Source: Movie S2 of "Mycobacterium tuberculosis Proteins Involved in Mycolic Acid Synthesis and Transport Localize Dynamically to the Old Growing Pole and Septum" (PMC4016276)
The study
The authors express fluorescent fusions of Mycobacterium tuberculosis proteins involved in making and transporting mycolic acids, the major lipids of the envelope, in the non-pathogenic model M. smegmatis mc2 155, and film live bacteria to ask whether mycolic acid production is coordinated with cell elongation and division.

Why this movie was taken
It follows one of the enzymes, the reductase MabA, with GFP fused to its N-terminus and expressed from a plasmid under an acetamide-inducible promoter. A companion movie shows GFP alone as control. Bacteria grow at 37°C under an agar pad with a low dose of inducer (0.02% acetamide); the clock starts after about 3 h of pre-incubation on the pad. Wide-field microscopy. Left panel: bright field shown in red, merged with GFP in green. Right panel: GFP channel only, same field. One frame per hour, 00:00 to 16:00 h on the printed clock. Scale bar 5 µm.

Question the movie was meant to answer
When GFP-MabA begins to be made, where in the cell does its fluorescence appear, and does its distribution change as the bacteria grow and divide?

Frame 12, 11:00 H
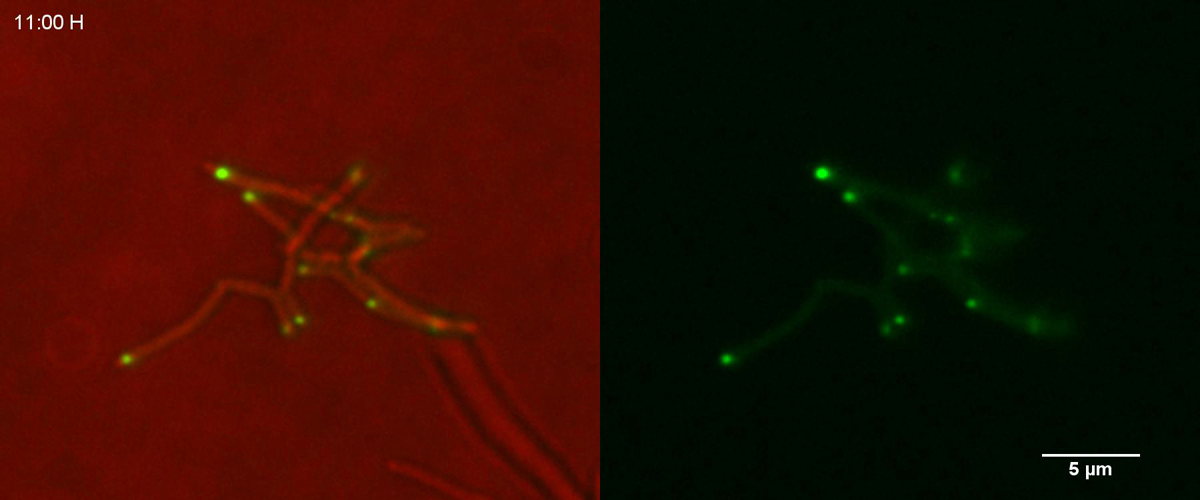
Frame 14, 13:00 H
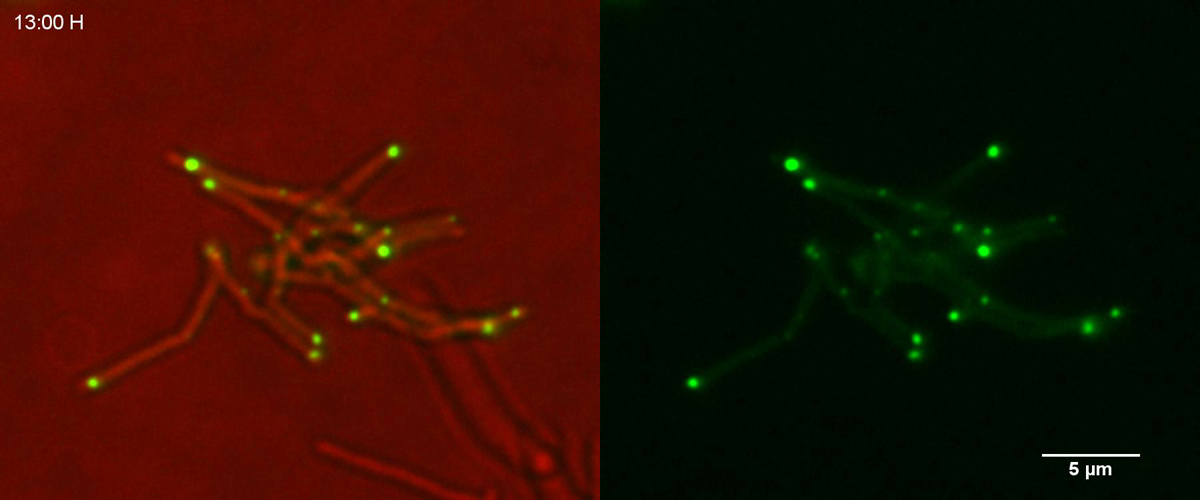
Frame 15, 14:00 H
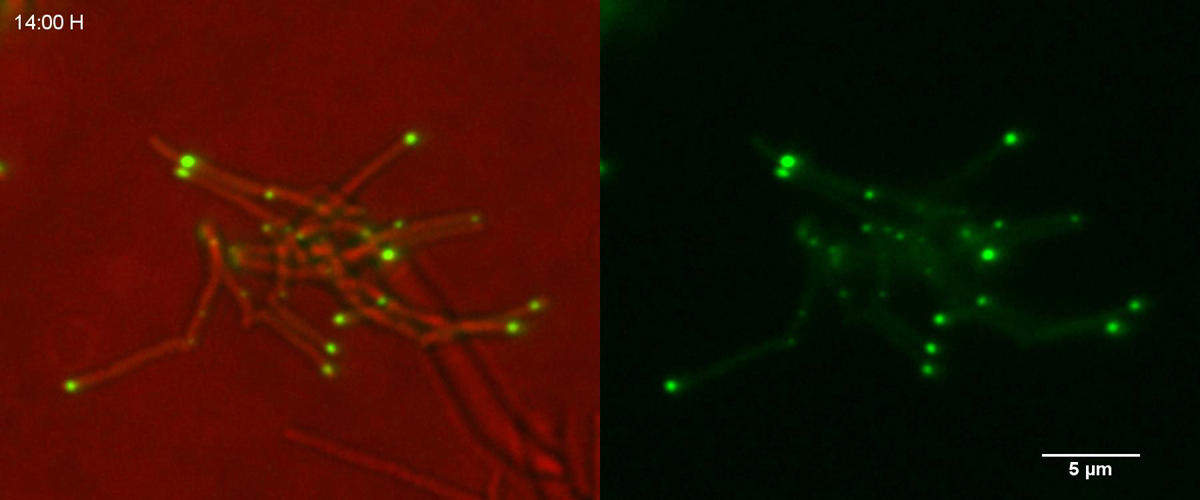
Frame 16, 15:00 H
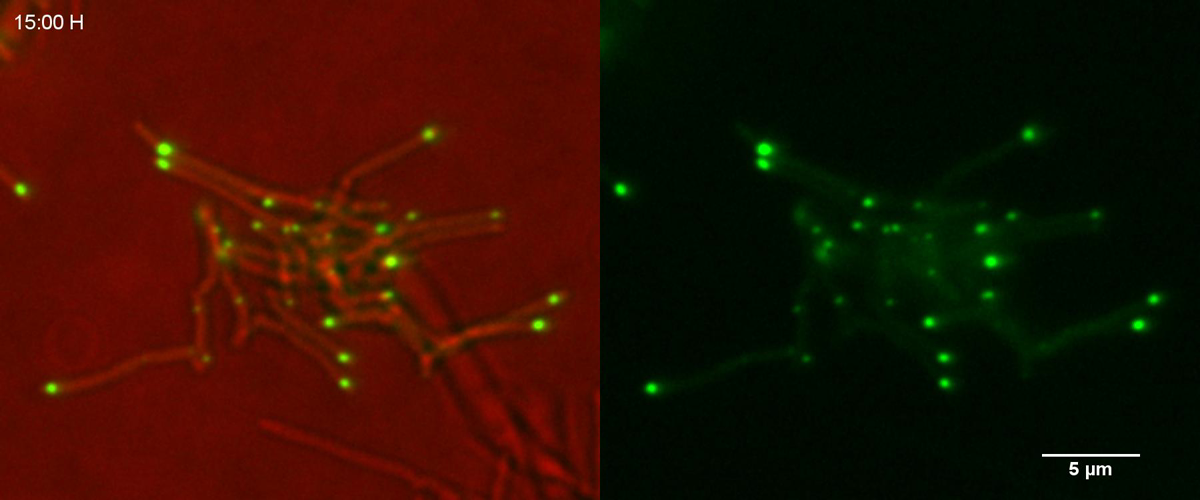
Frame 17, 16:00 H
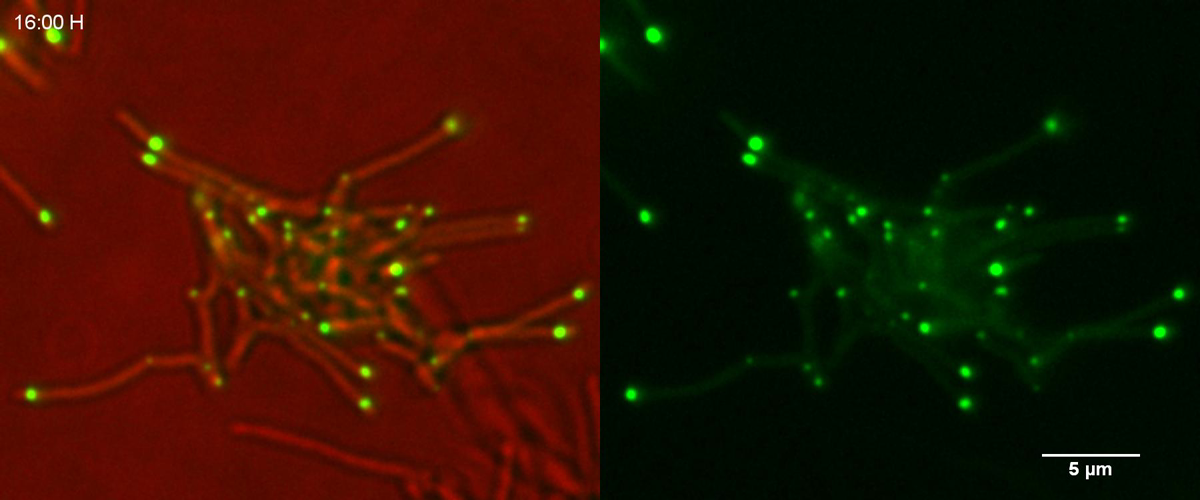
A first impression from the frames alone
The brightest GFP-MabA focus separates from the growing tip and lags about 2 µm behind. Seen: this focus sat close to its pole for about 13 h. From 14:00 a tip with only diffuse GFP-MabA extends beyond it, and the gap is about 2-2.4 µm at 14:00-16:00. The focus is also the largest and brightest in the lineage and has gained signal almost every hour. Inference: material that began at a pole may have become a low-turnover cluster or inclusion that growth leaves behind. If so, polar foci are of two kinds, recruited enzyme that follows the growth zone and aged material that does not. The overexpressed fusion could produce this. A second expressing cell sliding past would look the same.

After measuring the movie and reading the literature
Bright enzyme spot left behind by growing tip
In one mycobacterial lineage, one large spot of a fluorescent lipid-making enzyme went from about 1 to about 2.5 micrometres behind the cell tip in five hours, while all five other spots measured at outward cell ends in the last frame lay within 0.8 micrometres of theirs.

Mycobacteria lengthen at their tips, and the source paper holds that GFP-MabA foci settle at the old growing pole as enzyme complexes. In Movie S2, one of six outward-end foci measured does not keep its place.

What is seen: this focus lies 0.6-1.0 µm from the bright-field tip from 08:00 to 12:00, then 1.35, 2.35, 1.94 and 2.50 µm at 13:00-16:00 (a second routine agrees for the last four). The other five lie 0.54-0.77 µm from their tips at 16:00. The extension contains diffuse GFP near body level, while the off-cell halo at the same radius is near zero.

What goes against the first account: the gap predates 14:00 and shrinks once, at 15:00. Before 08:00 an overlapping dark neighbour hides the end. Signal gain cannot be measured after 08:00 because the display clips, and 'largest' is firm only at 13:00, since later counts include part of a neighbour.

A passing second cell is unlikely. The dark neighbour lies behind by 08:00-10:00, and the later one has its own focus and end. Stacking is untested.

The event does not repeat cleanly in the four other movies opened. In S7, none of three MabA poles separates from Wag31 over ten hours (rescaled; one early mismatch excluded), though extra Wag31 is present. In GFP-InhA movie S3, both foci measured fall to 5.6-6.5 µm behind the tip at about 0.8 µm per hour, but they began inside the cell, and at least one ends at a division bend. Being outrun is thus ordinary for a septal focus, which strengthens that rival here. GFP alone shows no foci.

Mechanism is untested. FRAP, a membrane dye, Wag31 in this cell and a wall mark are all missing. I favour a slowly exchanging cluster of overexpressed fusion (about 50%), with a division-site focus next (about 25%). Two classes of polar focus cannot be claimed from one focus.

The passages read do not report the event. Figure 3 shows this movie but stops at 13 h and leaves the focus unlabelled. The Discussion rejects inclusion bodies partly because foci lie at the very end of the cell; this is one exception to one of its arguments.

The nearest paper opened shows static mycobacterial aggregates persisting over 12 h and kept away from growing cells; others show polar aggregates and tips growing away from immobile marks. What is left as new is a single measured case for a FAS-II enzyme fusion: a caution, not a principle.

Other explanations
1. The focus marks a future or finished septum, about 25%. For: S3 foci fall behind in the same way (lower right 1.71 to 5.56 µm in 5 h; lower left 1.30 to 6.51 µm in 6 h) and the lower-right one ends at a division bend. Against: the S2 focus began where the GFP-filled body ended, and no constriction is seen by 16:00. The movie ends before a division could decide it.
2. Functional polar focus that lags and catches up, about 12%. For: it regained 0.4 µm at 15:00; S7 foci track the pole. Against: 2-2.5 µm is about three times the gap of the other five foci.
3. Second cell sliding past or stacked, about 9%. Against: the early dark neighbour lies behind by 08:00-10:00; the later lower neighbour has its own focus and own end at 16:00 (0.66 µm). Exact stacking is untested.
4. Focus or display artefact, about 4%. Clipping alters brightness rather than position, and the tip appears in both bright field and GFP.

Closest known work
Nearest: PMC4109909 (opened, passages). In M. smegmatis, large static DnaK foci persist for over 12 h during outgrowth, and protein aggregates are partitioned away from growing cells. Left as new here: one focus of an overexpressed FAS-II enzyme fusion, at a former polar position, with a measured widening gap to a growing tip.
PMC6787098 (opened, Introduction and Results part): aggregation-prone reporter sits at M. smegmatis poles, dependent on HspX. Same: a polar spot may be an aggregate. Different: no growing-tip lag in the part read.
PMC6978421 (opened, passages): immobile surface marks are used to measure tip growth away from them. Same geometry; different object.
PMC5784251 (abstract opening only): polar membrane domain housing envelope enzymes.
PMC4016276 (source, opened).

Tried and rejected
Non-expressing neighbour as the source of the tip: rejected from bright field. Halo as the source of tip GFP: rejected for 14:00-16:00; at 08:00-11:00 the halo is about as bright as or brighter than the tip, so tip GFP cannot be judged then. Brightness gain after 08:00: not measurable. 'Largest focus' from 14:00: not firm, because the box overlaps the neighbour. S3 as a repeat: rejected, its foci begin inside the cell. S8: not measured, so no claim made. Earlier draft count 'five of six others' was wrong; it is five of five others. Earlier step sizes for tip and focus are also corrected.

